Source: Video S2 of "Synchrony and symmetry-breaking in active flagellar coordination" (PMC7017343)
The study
The author films single-celled algae bearing 2, 4, 8 or 16 flagella, swimming freely or held on micropipettes, and compares how the flagella of one cell are coordinated during swimming and turning.

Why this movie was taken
It is one of the high-speed recordings of freely swimming cells in which flagellar motion can be seen at the same time as movement of the cell body. The species is the quadriflagellate Tetraselmis subcordiformis; no mutant or drug treatment is mentioned. It is a single-panel, greyscale light-microscopy movie with no fluorescent marker. A clock in the frames runs from 0 to 2145 msec over 391 frames, about 5.5 ms per frame. A black scale bar is drawn, but its length is not given in the available text. Cells can roll and flagella can leave focus. An object at the lower right edge is not identified.

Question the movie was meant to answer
What does each visible flagellum do over time, and how does the cell body move and change orientation meanwhile?

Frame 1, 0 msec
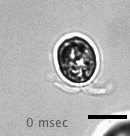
This is a single Tetraselmis cell, a green alga that swims with four flagella. In this genus they emerge from a pit at the anterior end of a walled body that is mostly filled by one chloroplast. Dynein motors bend each axoneme. In swimming relatives, breaststroke-like beats pull the cell forward, flagella first, while contractile fibres linking the basal bodies help set the gait. The rigid body does not crawl or change shape to move, and at this scale viscosity stops it almost as soon as thrust ends, so its motion should report directly what the flagella do. The movie tests how the flagella are coordinated as the cell swims and reorients; at 5.5 ms per frame, a beat of tens of hertz would be sampled only a few times per cycle.

At this moment the anterior pole points downward, where the flagella join the body. They splay to opposite sides, and one bends back along the cell's flank while the other curves outward at its tip. Only two broad strands are clear, so each may be an overlapping pair, or the others may lie out of focus. The posture would fit part of a power stroke, but a resting pose is equally possible; one frame cannot show whether the cell is swimming. The bright, refractile bodies inside are probably starch and the pyrenoid region.

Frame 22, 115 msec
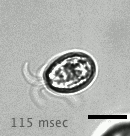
The cell is turning rather than cruising: its anterior pole swings through roughly 80° while its centre shifts only about a quarter of a body length. The turn is a ratchet. About every 22 ms the pole swings forward, usually by 15–20°, and then slips back by up to about 10°. Each swing comes as a flagellum on the flank facing away from the turn reaches straight out, as at 5, 26, 48, 70 and 109 ms, and sweeps back, lying near that flank at 54 and 115 ms. This fits power and recovery strokes near 45 Hz on the outer side, pulling that side forward and swinging the pole the other way. With almost no inertia, the body simply copies each stroke.

At least three flagella now separate into different curves, so some were hidden or overlapping at the start, and a resting pose is ruled out for one of them. The flagella on the inner side do not repeat the outer cycle. They mostly stay arched over their flank, but reach further out at about 26–37 ms and one lifts away again by 115 ms.

The internal pattern rearranges, mainly between 42 and 54 ms, so this rigid, somewhat flattened cell probably rolled or tilted too. What triggered the turn is not visible; it was already under way in the first frames.

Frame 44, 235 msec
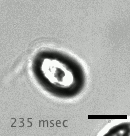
The cell keeps turning the same way. Its anterior pole gains roughly another 55–60°, to about 140° since the start, while the body drifts only about a fifth of its length. The flagella therefore still produce more torque than forward thrust, and without useful inertia this torque must be renewed at every beat. The ratchet continues about every 22 ms: forward swings of 8–17° are each followed by a slip of a few degrees, leaving only about 11° per beat, a little less than before.

The two sides are visibly unequal. On the outer side a flagellum stands straight out, nearly perpendicular to the body, at about 147, 169, 214 and 235 ms, and sweeps back as the pole advances, a high-drag posture that fits a power stroke. On the inner side, flagella lie as nested arches over their flank. They reach outward at about 120 and 164–175 ms and then fold back, so they are not completely still, but they show no such regular sweep. Unequal strokes remain the likely source of the torque.

The walled body also defocuses progressively, so it probably moved or tilted in depth; its fading internal detail is not chloroplast reorganisation.

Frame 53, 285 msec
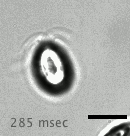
The cell keeps turning the same way, but each gain is partly undone, as expected when power and recovery strokes alternate in a viscous fluid. Its anterior pole swings forward by 240 ms, back by about 5° by 252 ms, forward by roughly 20° by 262 ms, slightly back by 273 ms and forward again by 285 ms. The net turn is about 35°, leaving the pole pointing nearly opposite to its starting direction.

The first cycle links motion to stroke. A flagellum on the outer side goes from straight and extended at 235 ms to curled back toward the flank at 240 ms as the pole advances, supporting the power-stroke reading. By 252 ms the outer flagella form a tight hook near the pole, probably a recovery posture, and the body has rotated back; at about 256 ms a strand is straight again. The cycle repeats about every 22 ms, keeping the beat near 45 Hz.

The inner flagella stay arched, standing further from their flank after 262 ms, and the body advances only about a seventh of its length, so the imbalance between sides probably persists.

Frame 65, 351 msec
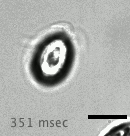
The cell is now turning in a clear ratchet-like rhythm, driven mainly by the flagella on the outer side of the turn. At 285, 306, 330 and 351 ms these lie swept back along the flank, and at each later sweep the anterior pole has swung forward, by about 20°. At 297, 318 and 339 ms they are hooked over the pole and the body has rotated back by 4–8°. Power strokes thus gain more than recovery strokes lose, as a slender filament can achieve in viscous fluid by changing shape. The net turn is about 40°, taking the pole past a full reversal.

Cycles of about 22 ms keep the beat near 45 Hz, and successive frames pass in order through hook, straight shaft and sweep, which makes a faster, aliased beat unlikely. The inner flagella keep similar arched shapes throughout, probably held or beating weakly; out-of-plane motion is possible. Their asymmetry with the outer flagella would supply the torque. The body also advances about a sixth of its length, slipping back slightly during recovery.

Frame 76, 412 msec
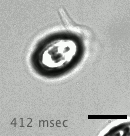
The cell keeps up its ratchet-like turn in the same direction. Its anterior pole gains about another 35°, while the body advances only about an eighth of its length. The outer flagella are hooked over the pole at 363, 384 and about 406 ms, near the ends of small backward rotations. By 372 ms they lie swept back, and the pole has swung forward.

The link between stroke and torque is clearest from 384 to 389 ms, when the hook opens into a straight shaft held away from the flank as the pole jumps forward. The straight posture returns at 412 ms with another gain, keeping the cycle near 22 ms. Its paired edges may be two flagella beating together, or one slightly out of focus. The inner flagella remain faintly arched, so the imbalance persists.

The body also appears to roll gradually: its profile broadens, and an anterior dark inclusion separates from the central mass in projection, more likely a changed viewing angle than organelle movement.

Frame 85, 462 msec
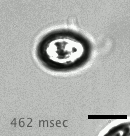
The cell continues its ratchet turn in the same direction, with its anterior pole now roughly 280° from where it started. The outer flagella still drive it. They are swept against the flank by 417 ms as the pole gains, then hook over the pole at 429 and 450 ms, when the body has swung back. They extend as a long straight shaft at about 434 and 456 ms, and by 440 and 462 ms are sweeping back beside the flank as the pole completes forward swings of about 17°. The shafts beside the flank look short at 440 and 462 ms because the stroke is further advanced and part of it is hidden by the body; the full length returns in each cycle. The net gain is about 28°, while the body advances only about a seventh of its length. Repeats of about 22 ms keep the beat near 45 Hz.

Another strand stays as a faint curl ahead of the pole while the shaft sweeps, at 440 and 462 ms. It leans to the outer side, so it is probably a quieter neighbour of the active flagellum rather than an inner one. The inner flagella are too faint and defocused here to follow.

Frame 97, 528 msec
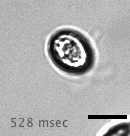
The cell continues its ratchet turn in the same direction, with the pole now within about 35° of a full circle. The outer flagella still set the rhythm. At 471, 495 and 516 ms they curl ahead of the pole in a recovery posture, and the body has slipped back each time. They then extend straight, and at 483, 504 and 528 ms stand out beside the outer flank with the pole swung forward. These swings measure about 24°, 15° and 21°, and the slips 3–8°. Sweeps 21–24 ms apart keep the beat near 45 Hz. The net turn is about 45°, with an advance of only about a seventh of a body length, so torque still outweighs thrust.

At 528 ms, faint flagellar contrast also reaches around the pole to the inner side. These inner flagella may be moving rather than held, but they are too defocused to follow. The body looks narrower and its inclusions overlap differently, so it has probably rolled and changed depth as it turned.

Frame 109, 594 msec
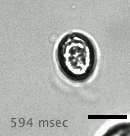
The cell completes a full turn on the spot. Its anterior pole swings through another 35° or so to point nearly where it did at the start, while the body advances only about an eighth of its length. About 360° in 594 ms works out at roughly 13–14° per beat at 45 Hz, so the spin is a sum of many small net gains.

The ratchet does not smooth out: forward swings end near 549, 565 and 588 ms, and each is followed by a backward rotation of a few degrees. Outer flagella reach out straight at about 543, 561 and 582 ms, with fainter traces by the outer flank one frame or so later, so the 21–22 ms rhythm persists.

Another strand stays near the pole while a longer one changes posture, so outer flagella do not all beat together. Inner flagella remain curved toward their flank, closest at 594 ms, supporting continued asymmetry. Shifting inclusion overlap suggests further roll.

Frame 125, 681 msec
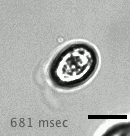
The cell carries its spin past a full circle without switching to forward swimming. Its anterior pole swings another 60° or so in the same direction, while the body advances only about a sixth of its length. At about 22 ms per beat that is roughly 15° each, close to the earlier average, so the torque is not fading.

The ratchet continues, with four forward swings of 15–18° and slips of 2–4°. A faint shaft is sweeping beside the outer flank at 610, 631 and 653 ms, about one beat apart. By 620 and 664 ms the outer flagella form a hook near the pole, and the turn has stalled or slipped slightly back.

One curved strand stays ahead of the pole even when the shaft is out, and nested strands arch by the inner flank. At least three flagella or groups therefore behave differently; the curved ones are probably held or beating weakly. A dark inclusion emerging near the posterior end from 636 ms suggests further roll.

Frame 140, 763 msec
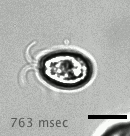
The cell keeps spinning the same way. Its anterior pole gains about 45°, while the body advances only about an eighth of its length, so torque still dominates. The beat-by-beat ratchet continues: the pole swings forward at about 686–697, 708–724, 735–741 and 752–763 ms, with pauses or slips of up to 4° between. The third swing is clearly weaker than the others, so strokes vary in strength while their timing holds. A defocused outer strand is extended at about 697, 719 and 757 ms, during the stronger swings.

The flagellar bases and proximal shafts return to focus by 763 ms, and inclusions overlap differently, so the anterior probably tilted back toward the focal plane as the body rolled. Two inner flagella lie nested close to their flank from 726 to 757 ms; at 763 ms one has lifted away and curves outward, opposite a similar outer curve. They are therefore not permanently held.

This near-symmetry may look like a breaststroke, but it arises when an inner flagellum moves just after the outer power stroke. A faint trace along the outer flank marks that stroke, so the asymmetry persists.

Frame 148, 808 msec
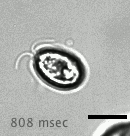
The cell keeps spinning, and the torque now traces most clearly to one flagellum, or a tightly coupled pair, on the outer side. This defocused strand is hooked near the pole at 774 ms, extends nearly straight at 780 ms and is swept toward the flank at 785 ms as the pole jumps forward. It hooks again at about 797 ms, after the body has slipped back by about 5°, then extends at 801 ms and sweeps at 808 ms with further gain. The 21–24 ms repeat again fits 45 Hz. The net turn is about 20°, with an advance of only a tenth of a body length.

Two sharper flagella do not share that stroke. One stays arched on the outer side, flexing modestly, perhaps dragged by the rotating body or nearby flow. The inner one reaches outward at 768 ms, folds back to its flank by 780 ms and then stays there, so it makes one isolated excursion of about 20 ms, the length of a single beat. Sister flagella on one cell can therefore be controlled differently. The near-symmetry at 763 ms did not lead to forward swimming, and my "outer flagella" probably combined one active strand with a quieter neighbour.

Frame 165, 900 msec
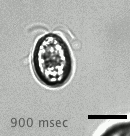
The cell keeps spinning in the same direction and has now made about one and a half turns. Its anterior pole gains another 55°, or roughly 13–14° per beat at 45 Hz, while the body advances about a fifth of its length. Four strokes account for the gain: the pole swings forward by 14–18° at about 819–830, 841–852, 863–873 and 884–894 ms, and slips back by 3–7° after each.

The same outer strand can be followed through these strokes. It is hooked ahead of the pole at about 841, 863 and 884 ms and reaches straight out at 825, 846 and 868 ms, then lies along the outer flank by 858 and 879 ms. It starts out of focus and becomes sharp by 868 ms, while the inclusions rearrange, so the body probably rolled or tilted and brought the active flagellum into the focal plane. Its neighbour stays arched ahead of the outer side throughout, so it did not take over the beat. A trace beside the outer flank at 900 ms fits another completed sweep. The inner flagella stay arched toward their flank, preserving the asymmetry.

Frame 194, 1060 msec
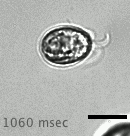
The cell keeps spinning in the same direction, now about one and three-quarter turns, at a steady rate. Its anterior pole gains about 90° in seven strokes, or 12–13° per beat at 45 Hz, each swinging the pole forward by 15–22° and losing 2–9° in recovery. The body also advances about two-fifths of its length, so these flagella still supply some thrust alongside the dominant torque.

The division among outer flagella is now direct. One extends straight out once per beat, at about 917, 939, 961, 983, 1006, 1027 and 1054 ms, while a neighbour stays arched or hooked ahead of the pole, as at 1032 and 1060 ms.

The inner flagella lie along their flank for most of this time, but one makes a single stroke. It lifts away at 966 ms, just after the outer flagellum has straightened, reaches far outward at 972–978 ms and is back on the flank by about 989 ms. It then stays folded to 1060 ms. So the inner side is mostly quiet, yet able to make a full stroke in about one beat, and this stroke does not visibly slow the turn. Internal structures shift in projection, including a ring-like body near the posterior, possibly the pyrenoid with its starch sheath, so the cell probably rolled or tilted.

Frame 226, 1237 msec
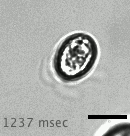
The cell has passed two full turns and is still spinning in the same direction, with no switch to straight swimming. Its anterior pole gains about 125–130°, or roughly 16° per beat, slightly more than before, so the driving torque is not weakening. Eight strokes each swing the pole forward by 15–25° and lose 2–7° in recovery; the largest is at about 1159–1170 ms. The body also advances about a third of its length along an arc that follows its pole, showing that some thrust persists.

The same flagellar asymmetry recurs in every beat. A straight outer strand extends from the pole at about 1098, 1120, 1142, 1164 and 1187 ms while its neighbour stays curved ahead and the inner flagella bend back along their flank. The strand's two edges could be a synchronous pair or one defocused flagellum. No clear inner stroke is visible here.

The ring-like posterior body, possibly the pyrenoid, disappears from view after 1122 ms, and a more symmetrical internal pattern with a posterior notch appears by 1209 ms. The pattern changes most during the forward swings at about 1114–1120, 1136–1142 and 1159–1170 ms, so each power stroke probably tilts or rolls the cell a little as well as turning it. The flagella blur from 1176 ms, probably through tilt or a depth change.

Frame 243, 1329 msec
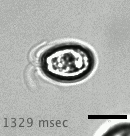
The cell keeps spinning in the same direction. Its anterior pole gains about 55°, or roughly 13° per beat at 45 Hz, while the body advances about a sixth of its length. Four similar strokes produce it: the pole swings forward by 14–17° at about 1248–1259, 1270–1281, 1292–1302 and 1313–1323 ms, and slips back by a few degrees after each. The posterior inclusions also shift during these swings, suggesting that the same thrust imbalance twists the cell slightly out of plane.

An outer strand stands straight out at 1275, 1296 and 1320 ms, the familiar high-drag posture. An inner flagellum again makes one isolated stroke: it lifts from its flank at 1302 ms, just after the outer strand has straightened, reaches outward at 1308–1313 ms and lies curled along its flank by 1324–1329 ms. Lifting and then sweeping back is the order of a recovery followed by a power stroke, which should oppose the turn, yet the pole swings on as usual, so outer torque probably exceeds it. The inner flagella are therefore neither passive nor beating continuously. The nearly symmetrical arches at 1329 ms recall 763 ms, and need not herald straight swimming.

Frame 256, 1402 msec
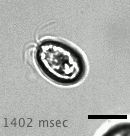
The cell keeps spinning in the same direction: its anterior pole gains about 40°, or roughly 12° per beat at 45 Hz, while the body advances only about a tenth of its length. Three strokes swing the pole forward by 15–19°, at about 1334–1351, 1362–1374 and 1385–1396 ms, and it slips back by 2–4° after each. A faint trace along the outer flank by 1353 ms fits a completed sweep, and at about 1357–1362 ms the outer flagella curl ahead of the pole as the body rotates back.

At 1390 ms the outer shaft stands straight out and looks like two crossing strands, with no separate hooked neighbour; by 1396 ms an arched neighbour is distinct again. The quieter outer flagellum may therefore join some strokes, so my active-versus-quiet division is probably not fixed.

The inner flagella stay close to their flank to about 1390 ms. One then lifts upright at 1396 ms, just after the outer shaft has straightened, and reaches well outward at 1402 ms. It is clearly not held, and its timing suggests an occasional stroke started in step with the outer one. Inclusions shift only modestly, so a changed view alone is unlikely to explain it.

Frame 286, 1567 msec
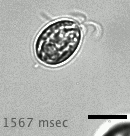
The cell keeps spinning in the same direction, now about two and two-thirds turns. Its anterior pole gains roughly 100°, or about 14° per beat at 45 Hz, so torque is undiminished; the figure is less certain here because the body is foreshortened. The body also advances about a third of its length, so some thrust persists.

Eight strokes drive the turn, about one every 22 ms. Most swing the pole forward by 12–23°, with a weaker one near 1451–1456 ms, and slips reach about 8°. An outer shaft stands straight out at about 1412, 1434, 1456, 1494, 1516, 1539 and 1561 ms, while another outer flagellum usually stays arched.

Inner strokes become more frequent. An inner flagellum lifts or reaches outward at about 1462, 1500–1511 and 1567 ms, each time within one frame of the outer shaft straightening, and the first two fold back in about a beat. The gaps between them are close to two and three beats. The inner side therefore seems to be set off by, or share a timing signal with, the outer flagellum, but to answer only some of its beats. The weak swing near 1456 ms may be one case in which an inner stroke offset the torque.

The ring-like posterior body, possibly the pyrenoid, is clear again at 1567 ms, so the cell has probably rolled and tilted. Nested inner curves may finally reveal all four flagella.

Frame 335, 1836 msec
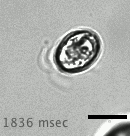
The cell keeps spinning in the same direction and has now passed three full turns. Its anterior pole gains about 185–190° in twelve strokes, or 15–16° per beat at 45 Hz, so torque is undiminished. Forward thrust also persists, carrying the body along an arc behind its pole.

At 1610 ms a long outer shaft stands out beside a hooked neighbour while the inner flagella curve back, the familiar asymmetry. The shaft returns about every 22 ms, and can still be followed as a blurred strand at 1742, 1764, 1786, 1808 and 1830 ms, when defocused arches otherwise flank the pole almost symmetrically. The symmetry is thus only apparent. The inner flagella stay folded from about 1582 ms, apart from one outward reach at 1786–1791 ms that is over by 1802 ms.

The ring-like posterior body is most distinct at 1654 ms, then gives way to a posterior notch by 1749–1791 ms, repeating the sequence of one turn earlier. The change comes in jumps: from 1666 to 1836 ms the inclusions rearrange sharply during each forward swing and little in between. Each power stroke therefore tilts or rolls the cell out of plane as it turns it, and a turning axis tilted to the focal plane would explain why similar views return once per turn.

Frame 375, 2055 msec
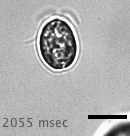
The cell keeps spinning in the same direction, now about three and a half turns, and the long train of unequal strokes shows no sign of ending. Its anterior pole gains roughly 120–125° in ten strokes, or about 12–13° per beat. Single swings range from about 9° to 21° and slips from 2° to 8°. Thrust also persists, carrying the body about two-fifths of its length along an arc behind the pole.

The active outer flagellum stands straight out about every 22 ms, as at 1940, 1963, 1984, 2006, 2027 and 2049 ms, while inner flagella arch over their flank. Its neighbour is usually arched, but moves between 1935 and 1963 ms: both outer flagella are hooked together at first, then the neighbour stands straight and half extended while the active one sweeps and recovers, and it is arched again by 1968 ms. The quiet outer flagellum can therefore also make an occasional excursion, out of step with its sister. At 2055 ms a straight strand projects from beside the outer flank, a late power stroke, while two arches flank the pole almost symmetrically, so those arches do not signal balanced swimming.

The foreshortened body lengthens in projection by 1907 ms as the flagellar bases sharpen, supporting a tilted axis. However, the ring-like body and posterior notch now appear together, so additional roll remains possible.

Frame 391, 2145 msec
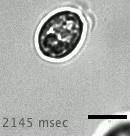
The cell ends the movie still spinning the same way, about 3.6 turns in all. Its anterior pole gains another 40–45°, while the body advances about a fifth of its length. Four strokes produce the gain, at about 2061–2079, 2090–2101, 2112–2123 and 2128–2139 ms; the third is the weakest, at roughly 9°, and the first is followed by a slip of about 10°. An outer shaft stands straight out at about 2072, 2095, 2116 and 2139 ms and is hooked or out of sight in between, while the inner flagella stay arched over their flank. That is recovery followed by a power stroke, once every 22 ms.

The inclusions rearrange most during the forward swings, so the strokes probably roll or tilt the cell as they turn it; a steady spin about a fixed tilted axis would give a smoother change.

Overall, the cell made about 96 strokes at 45 Hz. A typical stroke swings the pole forward by about 18° and its recovery gives back about 5°, leaving 13–14° per beat, consistent with a lasting imbalance among flagella. Whether it reflects a normal turning gait, impaired flagella or a nearby surface is not resolved here.

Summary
This *Tetraselmis* cell has a rigid body, so flagellar strokes must move it through a fluid where inertia is negligible. It spun in one direction throughout, about 3.6 turns in 2145 ms, and ended only about 0.6 body lengths from its start. Thrust persisted, but mostly carried the cell around a tight arc.

The spin is a ratchet that runs unbroken from the first frames to the last. About every 22 ms, or 45 times a second, an outer-side flagellum (or tightly coupled pair) extends straight, sweeps back and hooks forward again. The anterior pole swings forward by about 18° and slips back by about 5°, so some 96 strokes add up to the whole turn at 13–14° each. The body also moves forward in each power stroke and slips back slightly in recovery. A second outer flagellum mostly stays arched. The inner flagella lie folded along their flank for many beats and make occasional single strokes. Unequal activity on the two sides is therefore the likely source of the torque. Power strokes also tilt or roll the body, and the turn never gave way to straight swimming.

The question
Mostly answered for the body, partly for the flagella. Body movement is clear: sustained, stepwise rotation in one direction, with little net travel and changes in depth. The 0, 412, 763, 1329 and 2145 ms frames show its extent; 384–389 and 780–785 ms link individual outer strokes to jumps of the pole.

Three behaviours can be separated. One outer strand beats continuously near 45 Hz. Its neighbour is usually arched, but may join a stroke at 1390 ms and stands out of step at 1947–1956 ms. Inner flagella are mostly still, with isolated strokes of about one beat, clearest at 763–780, 966–989, 1302–1324, 1396–1412 and 1500–1521 ms. Whether the active strand is one flagellum or two in step, and what defocused flagella do, remains unresolved; four samples per beat also limit exact phases.

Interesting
1. Turning never ends in this movie, and the cause is unknown. In *Chlamydomonas*, a mutant with one flagellum also rotates continuously, at about 4 turns a second with a 67 Hz beat (PMC12053360), so one active flagellum can be enough. A second *Tetraselmis subcordiformis* cell from the same study circles for about 5 s and then swims off flagella first, so long circling need not mean permanent damage. Filming cells far from and near surfaces through such a switch, with the lengths of all four flagella measured, would separate a turning gait from impairment or a surface effect.

2. Inner strokes are intermittent but not randomly timed: in all the clear cases the flagellum lifts within one frame, about 5 ms, of the outer shaft straightening, and the turn is not visibly slowed. The outer stroke could trigger a resting flagellum through flow, body movement or basal-body fibres. In the octoflagellate *Pyramimonas octopus*, quiescent flagella vibrate slightly and can jump to full beating when disturbed (PMC7616082), and a pipette-held *Tetraselmis* in the same study beats some flagella while others rest. I am confident of the intermittency and moderately confident of the timing link. Faster imaging of pipette-held cells from the anterior end, with single flagella nudged or calcium changed, would test it.

3. Views of the inclusions repeat one turn apart: 153, 763 and about 1351 ms look very alike, 763 and 1351 ms almost identical. Net roll over each of those turns was therefore probably near zero or a whole rotation, although individual strokes tilt or roll the cell. This fits a turning axis tilted to the focal plane; by about 1885 ms the match is poorer, so the axis probably drifts. I am moderately confident; three-dimensional tracking of the inclusions would test it.

